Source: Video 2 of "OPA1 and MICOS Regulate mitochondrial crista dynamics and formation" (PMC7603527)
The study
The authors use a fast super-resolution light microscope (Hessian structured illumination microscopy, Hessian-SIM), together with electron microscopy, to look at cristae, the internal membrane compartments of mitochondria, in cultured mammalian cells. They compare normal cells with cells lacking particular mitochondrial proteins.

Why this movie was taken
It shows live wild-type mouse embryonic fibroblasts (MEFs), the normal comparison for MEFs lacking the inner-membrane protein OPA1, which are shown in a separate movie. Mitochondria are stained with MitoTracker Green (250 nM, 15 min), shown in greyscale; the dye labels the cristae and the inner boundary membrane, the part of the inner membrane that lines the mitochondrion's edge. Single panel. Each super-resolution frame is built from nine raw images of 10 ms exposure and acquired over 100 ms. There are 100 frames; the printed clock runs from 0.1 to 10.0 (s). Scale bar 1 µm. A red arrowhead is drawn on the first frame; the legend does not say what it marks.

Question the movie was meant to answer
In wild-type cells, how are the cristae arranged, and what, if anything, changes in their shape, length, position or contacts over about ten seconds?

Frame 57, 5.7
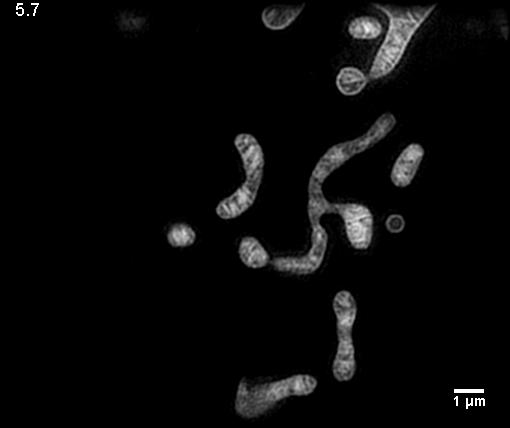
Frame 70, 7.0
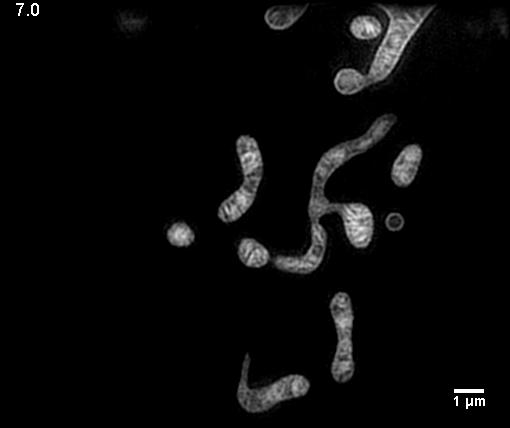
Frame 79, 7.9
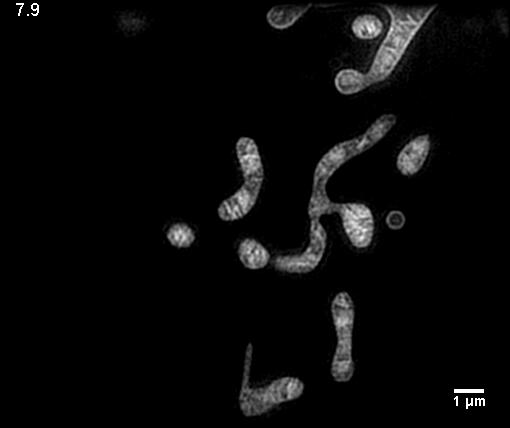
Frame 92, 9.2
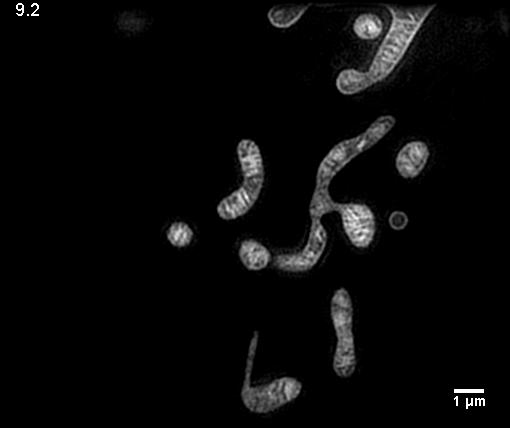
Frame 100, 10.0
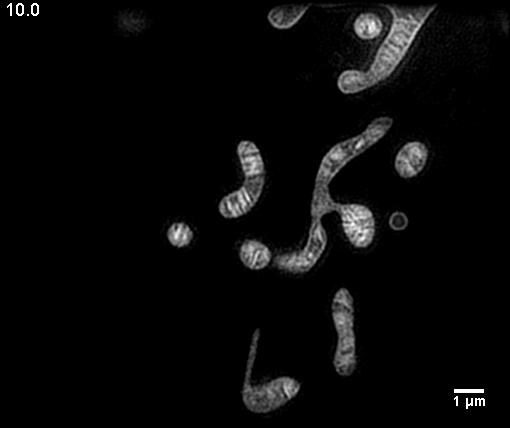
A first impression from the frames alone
Thin inner-membrane-positive tubule is drawn out of a thick mitochondrion while the body retracts and rounds, then nearly stalls. Seen: a stub appears at about frame 53-54 and lengthens quickly to frame 70, then more slowly, reaching nearly 2 µm. The opposite tip withdraws, the base turns angular and later rounds, and the tubule carries MitoTracker Green signal. Established: kinesin-1 can pull thin tubules from mitochondria along microtubules. Inference: motor pulling transfers membrane from the body, and slowing would reflect rising tension or motor loss. An open question is how inner membrane is supplied, for example whether cristae near the base unfold to feed the tubule.

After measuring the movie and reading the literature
Thin tube drawn from a mitochondrion that rounds up
In one normal mouse cell, one mitochondrion puts out a straight tube about 0.2 micrometres thick and 2 micrometres long in under five seconds and its body then shortens and rounds, which resembles the already described pulling of thin tubes out of mitochondria, though the cause was not tested here.

What cannot be tested comes first. Nothing in this movie identifies a motor, a microtubule, a force or a crista that supplies membrane, and there is no z-series. All that follows is one tubule on one mitochondrion.

The event itself is there. A wild-type MEF mitochondrion, hazy at its left end, shows a stub at frames 53-54 that becomes a straight thin tube. Its tip moves at about 0.6 µm/s to frame 70, 0.36 µm/s to frame 90 and 0.11 µm/s afterwards, ending at 2.0-2.1 µm. Width stays near 0.19-0.20 µm. The first reader's time course is right, with one correction: the body does not become rounder during the fastest extension, but after it, and its outline was already shrinking beforehand, partly through focus.

Focus is the main danger. This end is coming into focus as the stub appears, and haze settles only at about frame 71. Extension from frame 53 to 66 could therefore include some entry into focus. Later advance is harder to explain that way: the tip keeps moving while the base stays put and haze is steady. Spots within the tube also move outward at 0.3-0.4 s lag, but at 0.2 s the estimate halves and in the last second falls to zero, so this supports extension only weakly and cannot establish flow.

From frame 71, body area lost (0.27 µm²) resembles tubule area gained (0.22 µm²). Estimated surfaces and volumes do not match: the body seems to lose about twice the surface, and several times the volume, that the tube gains. Transfer of body membrane to tube is thus plausible, not shown. Signal totals do not help, because brightness drifts both ways across the field.

Two of five other movies show narrow projections changing within seconds (HeLa; HCT116). Mic60 knockdown shows beaks only, and sampled frames of two knockouts show none. Single fields support no genotype claim.

The source paper uses this movie for cristae; Fig. 4A crops out this mitochondrion and Fig. 4B counts crista events. The nearest known work describes thin tails pulled from bodies that become spherical, usually with both membranes, and KIF5B-driven tubules of 80-350 nm, including in MEFs. The best reading is one clean, fast example of known mitochondrial tubulation. A pulling motor is the likeliest cause by analogy, and the open question of membrane supply is not answered here.

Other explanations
1. A pre-existing tube only entering focus (about 12%). For: this end is out of focus until about frame 50 and haze falls as the stub appears; faint out-of-focus haze of a thin tube may be clipped by processing; no z-series exists. Against: advance after frame 71 with steady haze, and outward speckle motion at longer lags. Not excluded for frames 53-66.
2. Fixed tip with the body retracting to leave a tail (about 3%). Against: the tip moves in the lab frame while the base does not.
3. Pull by a hitchhiked organelle or growing microtubule end rather than a motor on the mitochondrion (about 20-25%). Not distinguishable; organelles are cited as force sources.
4. Illumination damage. It could add rounding, but does not readily explain a straight directed tube. Signal in other regions drifts both ways (+41% arrowhead mitochondrion, -25% neighbouring rod, -26% target), so bleaching, scaling, motion and focus cannot be separated.

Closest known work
Nearest, PMC10998583 (opened by passages): thin tail drawn from a body that becomes increasingly spherical, explained by membrane drag and volume conservation; 81% of spontaneous tubulations carry both membranes. Same: thin tail, rounding body, inner membrane included. Differs: label and later fission.
PMC7478960 (opened by passages): KIF5B-driven dynamic tubulation by live GI-SIM, tubules 80-350 nm, also seen in MEFs; differs in outer-membrane and nucleoid labels.
PMC10215794 (opened by passages): review; KIF5B- and microtubule-dependent, reproduced in vitro; nanotunnels may contain matrix and cristae.
PMC12211560 (opened by passages): cristae and inner-membrane area linked to sphere-tubule shape; no pulled thin tube in the passages read.
The original 2015 tubulation paper was not found in the search.
Left as new: only a 0.1 s inner-membrane-dye record of one event and an unproven hint of internal flow.

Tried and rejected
Integrated signal as a membrane budget: rejected, regions drift both ways; one control region ("small round L") was misplaced on nearly empty background and is discarded. Ellipsoid volume and surface: before frame 70 focus-contaminated, and after frame 70 still does not balance with the tube (see best explanation). Crista spacing near the base: unresolvable. Speckle speed: lag-dependent; short lags may be biased low by temporal denoising and one-pixel steps, but that was not verified. Missing and not runnable, as no tool calls remain: speckle test on a non-growing tube, frame-by-frame projection count in the other movies.

